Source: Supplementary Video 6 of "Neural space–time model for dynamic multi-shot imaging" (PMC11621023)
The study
The authors develop a computational method, the neural space–time model (NSTM), for microscopes that combine several sequentially captured raw images into one picture. It estimates the scene and its motion together, and they test it on three imaging systems.

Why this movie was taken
It is the differential phase-contrast (DPC) test on a live, moving C. elegans (strain not stated, no fluorescent label). Four raw images were taken one after another, each under a different half-circular LED pattern (10x 0.25 NA objective, 25 ms exposure). All panels are computed from these same four images. Left column: NSTM, which gives an image for each time point. Right column: conventional reconstruction, which assumes a static scene. Top row: amplitude; bottom row: quantitative phase; grey bars give values (units not printed). The printed counter is the raw-image frame number (1 to 4), not a clock. The second part plays NSTM at interpolated times between captured frames, with decimal frame numbers. Real time between frames is not stated. Scale bar 50 µm.

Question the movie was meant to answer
How do the two reconstructions of a moving worm compare, and what, if any, movement of the worm can be seen across the four raw images?

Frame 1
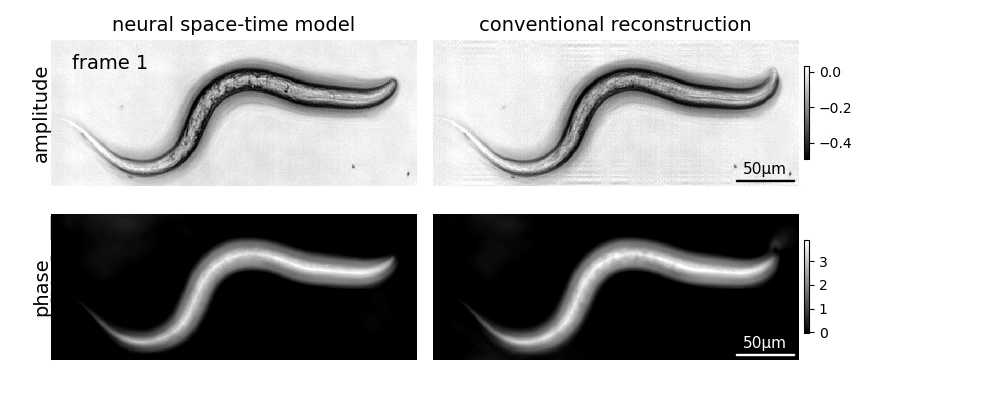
This is a living C. elegans holding an S-shaped wave, the posture its crawling muscles produce. Its body is a pressurised tube: an elastic cuticle surrounds fluid and organs, and four longitudinal strips of body-wall muscle pull against that pressure. Motor neurons excite muscle on one side while inhibiting the opposite side, so bends alternate dorsally and ventrally; in forward crawling they travel from head to tail.

The thin, whip-like end is the tail and the blunter, hooked end the head. Behind a smoother, finely lined anterior region, probably the pharynx, the trunk is packed with dark granules, probably mostly in intestinal cells. By the scale bar the worm is about 0.35 mm long, suggesting a young larva. No label is present: amplitude reports absorption and scatter, while phase reports optical thickness, highest along the midline as expected for a rounded body.

The test is whether the worm moves across four exposures. One frame cannot show direction, but the static-scene reconstruction already hints at motion: it smears the trunk granules and leaves a ghost beside the head tip, whereas NSTM keeps both distinct. The head probably swings or advances most, while the overall bend changes little.

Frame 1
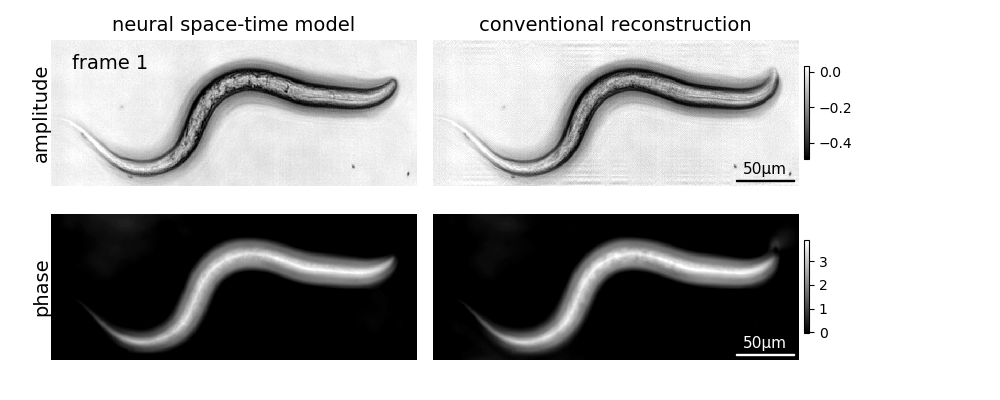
The worm has not moved in this interval because no new moment of its life is shown: the counter still reads frame 1, and the same reconstructed instant is held on screen. The head hook, the trunk bends, the tail whip and the individual gut-region granules all keep their places. This stillness therefore says nothing about whether the muscles were active or pausing, and cannot be read as a rest in crawling.

The evidence for motion is still indirect. The conventional result combines all four exposures, so its blurred trunk granules and doubled head tip probably record displacement during the later exposures. The next raw-image time will test whether the head swings sideways, the body slides along its own track, or both.

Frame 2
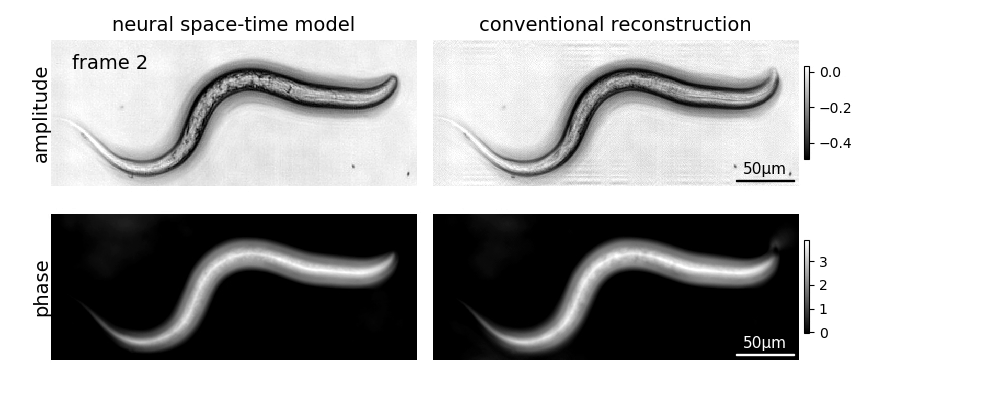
The worm is crawling forward, its body sliding along its own track while its head hook tightens. A dark mark where the smooth anterior region meets the granular trunk, probably near the pharynx–intestine junction, shifts about 2 µm toward the head, and the granules at the trunk crest shift by the same amount. The head tip travels farther, about 3 µm, and its axis turns by roughly 8°. The crest itself stays in place, so tissue is passing through the bend. Relative to the body, the bend therefore moves tailward, as expected when alternating dorsal and ventral contractions drive forward thrust with little slip.

Gut contents shifting inside a still worm could also move granules, but the head's advance favours whole-body motion. Granules at the rear of the gut slide almost as far as those at the crest, whereas the tail bend creeps less than 1 µm. So the trunk moves as well as the head, though the head still moves most. The conventional image, built once from all four exposures, stays unchanged, and its ghost beyond the head tip lies in the direction of advance.

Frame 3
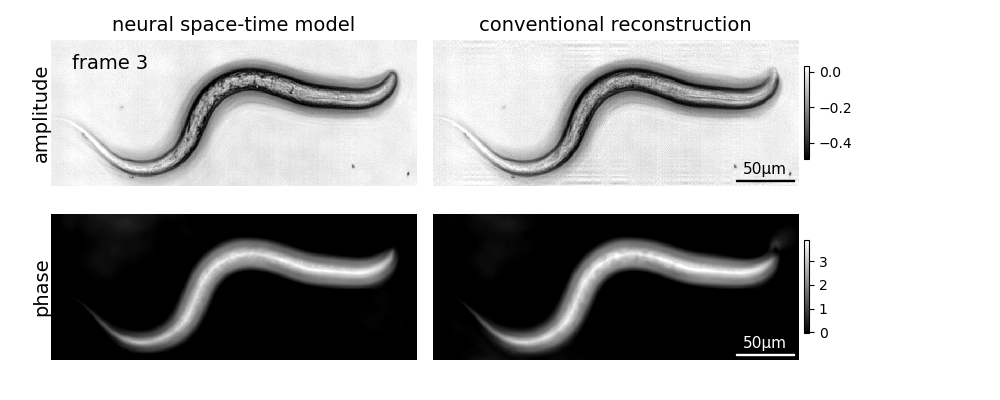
The worm keeps crawling forward along the same track, and its head bend is growing. The head tip pushes about 3 µm farther along its hook and its axis turns by roughly another 9°, while the outer edge of the hook barely shifts, so the head is following its own curve rather than sweeping sideways as a whole. The dark mark near the probable pharynx–intestine junction and the granules at the trunk crest move headward again by about 2 µm, while the crest stays put. A speck lying well clear of the worm does not move, which rules out drift of the whole field.

Head and neck muscles on the inner side of the hook are probably shortening as the opposite side relaxes, laying down the curve that the following body will pass through. The tail bend again creeps forward by less than 1 µm; its smooth, tapered outline has few marks to track, so this is the least certain part of the slide. The head now comes close to the faint extra tip in the conventional image, supporting the idea that this ghost records later head positions.

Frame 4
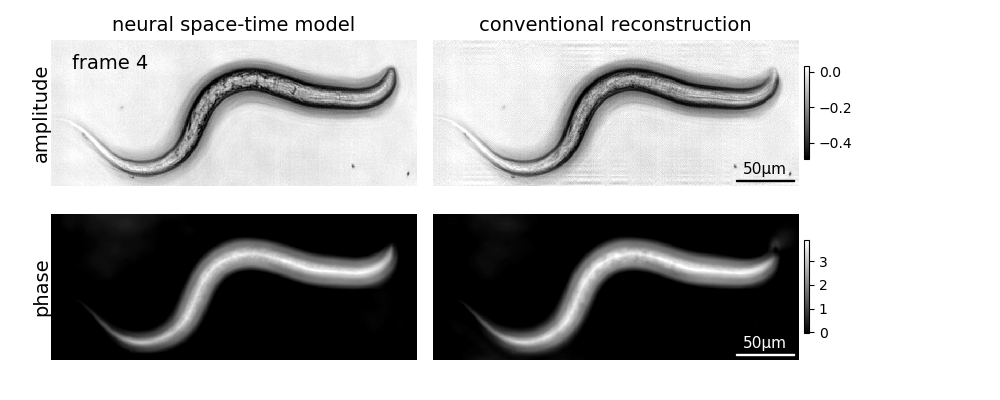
The worm keeps crawling forward at the same step per exposure, with no sign of pausing or reversing. The dark mark near the probable pharynx–intestine junction and the granules at the trunk crest move about 2 µm headward together, while the crest and the nearby speck stay put. The head tip advances about 3 µm and turns more steeply along its hook, visible in both amplitude and phase, with its outer edge nearly fixed. The hook is therefore still deepening, probably through continued shortening of inner-side head and neck muscles, as body-wall contractions drive the trunk behind it. The rear of the gut slides about as far as the crest, but the tail bend again lags, moving less than 1 µm.

The head now reaches the position of the faint tip in the conventional image and covers its dark phase spot, strong support for those being traces of its later positions. NSTM resolves a trunk slide of only about 6 µm in total, although its motion is inferred from all four exposures jointly. Without real timing, crawling speed remains unknown.

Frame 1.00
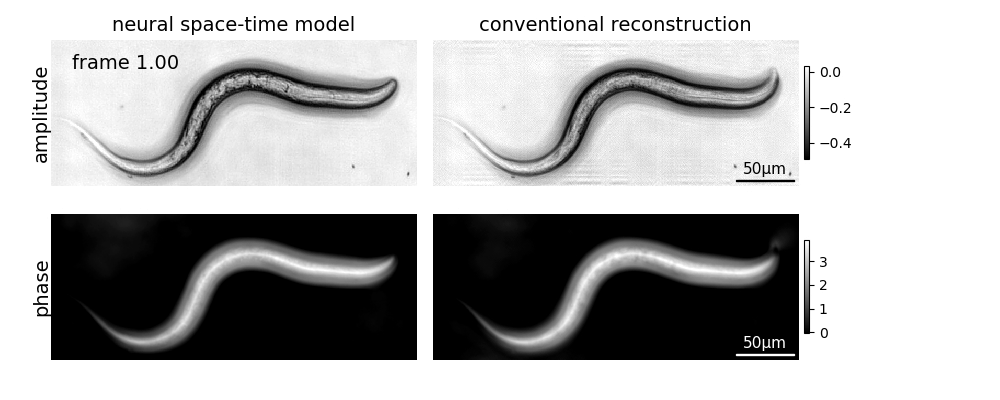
The worm has not reversed. The counter restarts at 1.00 as the movie replays the same four exposures at interpolated times, so the straighter head is its starting posture seen again.

Comparing this start with frame 4 shows the whole slide. The dark mark at the probable pharynx–intestine junction and the granules at the trunk crest both advance about 6 µm, while the crest and the nearby speck stay fixed, so the trunk slides forward through its own bend. The head tip travels farther, 9–10 µm, and its axis turns by more than 20°. Such a turn lengthens the outer side of the hook by about 3 µm, which accounts for the difference, so active bending by head and neck muscles probably adds to the forward slide. The slide shrinks toward the rear, to about 2 µm at the tail bend.

Four 25 ms exposures put at least 75 ms between first and last, so the trunk crawled no faster than about 90 µm/s. Poses replayed between captures will be the model's estimates rather than new observations.

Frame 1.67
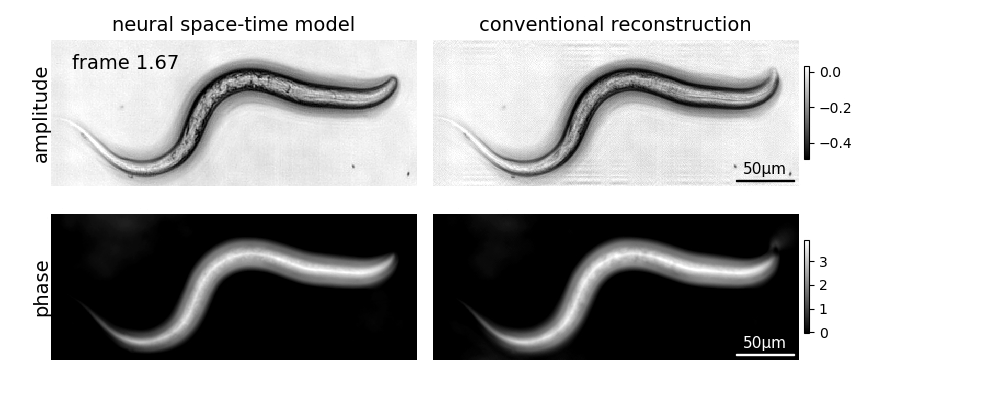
The worm is retracing the first part of its forward slide, with trunk tissue again passing through a bend that stays in place. Between 1.00 and 1.67, the dark mark at the probable pharynx–intestine junction and the granules at the trunk crest creep about 1.4 µm headward, two-thirds of the step seen earlier between captures. The nearby speck stays fixed. The head tip advances about 2 µm and its hook tightens by roughly 5°.

The posture hardly alters elsewhere because this is a tiny part of an undulation. With little slip, a crawler slides about one wavelength along its own curve per bending cycle. This worm's wave, measured along the body from one trough to the next, spans about 220 µm, shorter than the worm as is typical of crawling [PMC4277086], so the whole 6 µm slide is only about 3% of a cycle. The same muscles probably stay contracted throughout, their balance shifting only slightly.

The advance shows no jerk or reversal, but these in-between poses are the model's interpolation, so that smoothness is not independent evidence of steady muscle force.

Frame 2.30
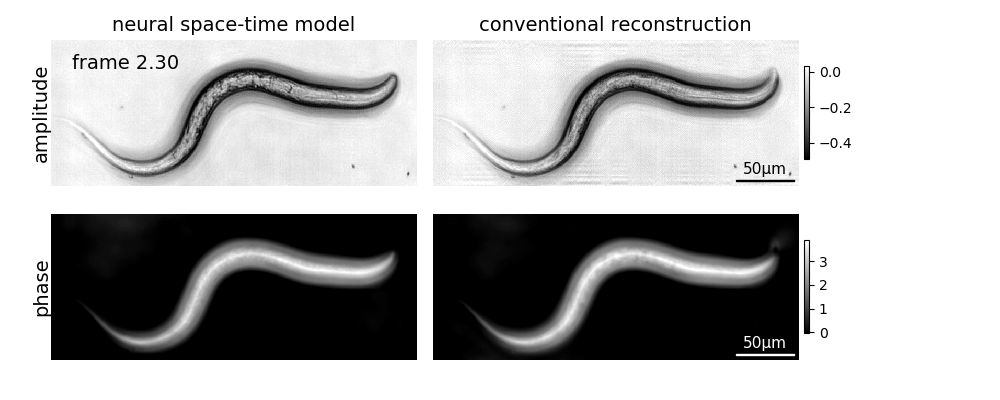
The worm keeps sliding headfirst along its own track, and its gut region moves as one piece with no visible churning. The dark mark at the probable pharynx–intestine junction and the granules at the trunk crest creep about 1.4 µm headward together, keeping their spacing, while the crest stays put. This is only weak evidence that the gut is carried with the body wall, because NSTM warps one shared scene smoothly and so favours granules that keep their spacing. The head tip moves about 2 µm farther along its hook, which tightens by roughly another 5°.

That near-absence of sideways slip is what makes the bends useful. In crawling worms generally, the surface resists sideways motion of the body more than lengthwise sliding, so muscle-driven bends pushing obliquely against it yield forward thrust. The trunk also keeps its width and phase profile, as expected if its internal fluid holds volume while muscles change only the curvature.

The slide passes the second capture without a visible jump, but the model's smooth interpolation could hide brief changes in muscle force.

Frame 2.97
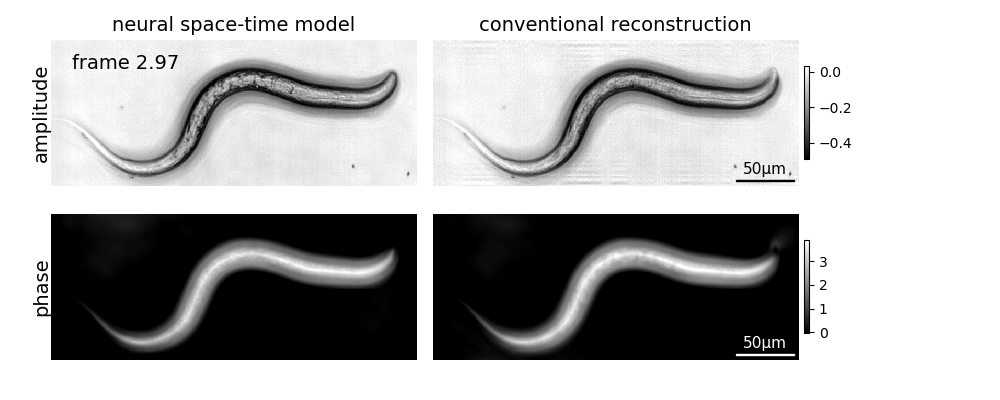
The worm continues its forward slide at an unchanged pace, and the head keeps bending as it advances. The head tip moves roughly 2 µm along its hook and points about 7° more steeply, while the dark mark at the probable pharynx–intestine junction creeps about 1.4 µm headward, as in the stretches before. The trunk crest and nearby speck hold still, so the extra movement at the tip is probably local bending or steering added to the shared slide.

In C. elegans generally, head motor circuits help start each bend, and stretch-sensitive motor neurons along the body help pass it backward: bending in one segment promotes the same bend just behind it, although the nerve cord also holds rhythm generators of its own [PMC5780042]. The deepening hook may be the start of such a bend, but this interval is far too short to show it reaching the trunk.

The movement is gradual, with no reversal. At 2.97 the pose is essentially that of the third capture, so this stretch is anchored by an exposure close to its end, although the path leading there is still the model's estimate.

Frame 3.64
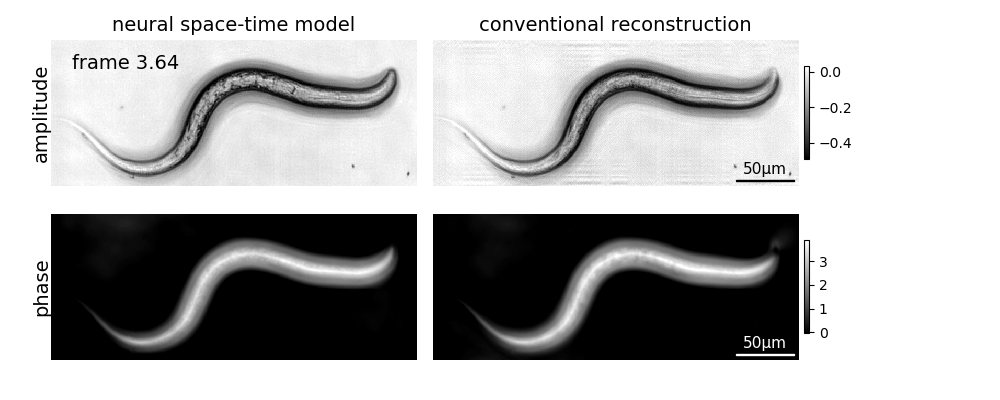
The worm is still moving forward at its earlier pace, and its head hook goes on tightening. The dark mark at the probable pharynx–intestine junction and the crest granules shift headward by about 1.4 µm, the same as in each preceding stretch, while the nearby speck stays fixed. The head tip advances a little over 2 µm and its axis turns by roughly another 4°. The muscles on the inner side of the hook are therefore probably still shortening, rather than merely holding tension. The smallness of the step reflects the short time it covers, not a pause.

The fine lines of the probable pharynx stay continuous, with no visible opening of its lumen. In feeding worms the pharynx pumps up to about four times per second [PMC4585839], so this sequence may be too brief to catch a pump, and a reconstruction that warps one shared scene could hide one. These poses between the third and fourth captures are interpolated too.

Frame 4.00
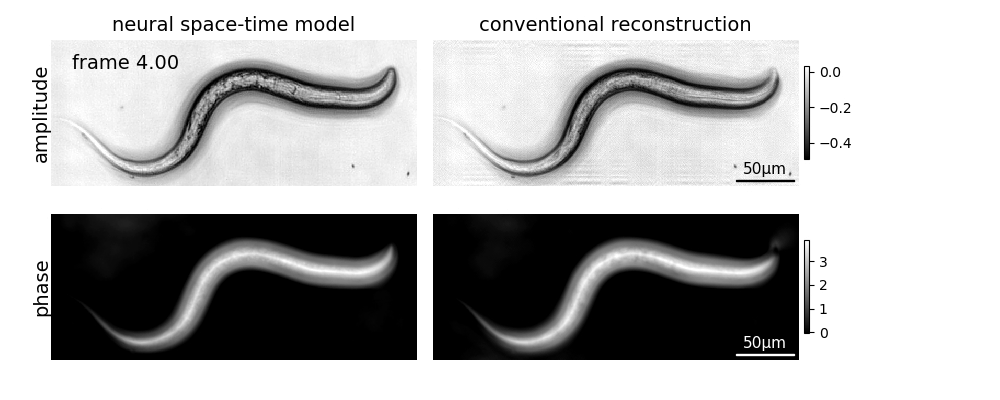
The worm keeps sliding right to the end: from 3.64 to 4.00 the dark mark at the probable pharynx–intestine junction and the crest granules advance another 0.7–0.8 µm, just what the earlier pace predicts for this shorter time. The head tip moves about 1 µm farther along its hook and its axis turns by a further 2° or so. Crawling has therefore neither slowed nor paused, and the body-wall muscles probably hold nearly the same bends while those on the inner side of the hook go on shortening. The steady pace across the whole replay matches the equal steps at the four captures, although a smooth motion model would hide brief changes of speed.

Overall, the worm crawls forward along its own track while its head hook deepens, motion that the static-scene reconstruction turns into blurred granules and a ghost at the head.

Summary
C. elegans crawls by pulling four strips of body-wall muscle against a pressurised, elastic tube. Alternating dorsal and ventral contractions make bends that push on the surroundings, so the body slides along its own curve. At frame 1 this probable young larva (about 0.35 mm) holds an S-shaped wave with a shallow head hook. From frame 1 to frame 4 the dark mark near the probable pharynx–intestine junction and the trunk-crest granules move about 6 µm headward, in three equal steps of about 2 µm, while the crest and a nearby speck stay put. The trunk is therefore passing through its own bend. The head tip travels 9–10 µm and its axis turns by more than 20°, in similar steps at frames 2, 3 and 4, probably because head and neck muscles on the hook's inner side shorten. The replay from 1.00 to 4.00 shows the same slide at a steady pace to the end, with no reversal or pause, but its in-between poses are estimates. The whole movie covers only about 3% of an undulation cycle.

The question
The movie answers clearly that the worm moves, and partly how well each method captures it. NSTM shows forward sliding and a deepening head hook (frames 1 to 4, best seen in 1.00 against 4.00). The conventional reconstruction gives one unchanging image, in which trunk granules are smeared and the head tip carries a ghost, with a dark phase spot beside it. At frame 4 the NSTM head reaches that ghost's position, supporting motion as its cause. The smooth body outline and tail look similar in both. No independent ground truth is shown, interpolated poses are not observations, and without real timing only an upper limit on trunk speed, about 90 µm/s, can be given.

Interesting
First, the head tip moves farther than the trunk slides, and turns. The extra 3 µm or so is what a turn of this size adds along the outer side of the hook. This could be steering, or the start of a new bend that would pass tailward. I am fairly sure of the difference, unsure of its cause. Longer recordings with a calcium reporter in head muscle or head motor neurons would distinguish them.

Second, the slide fades toward the rear: about 6 µm at the crest, 5–6 µm at the rear of the gut, but only about 2 µm at the tail bend and less certain beyond it. Either the body briefly lengthens in front of the tail, or the model underestimates sliding where the smooth taper offers few marks. I favour the second, because debris lying just outside the tail bend shifts along with it by about 1 µm, as if the estimated motion were blurred between worm and surroundings; the debris could instead be stuck to the cuticle. Fluorescent marks along the cuticle or muscle, imaged in single fast exposures, would test it.

Third, trunk granules move together with little visible rearrangement, suggesting that gut tissue is carried passively with the body wall. Confidence is low to moderate, because NSTM's smooth warping favours this. Separately labelled gut granules and body-wall muscle, tracked at high speed, would show any relative movement.

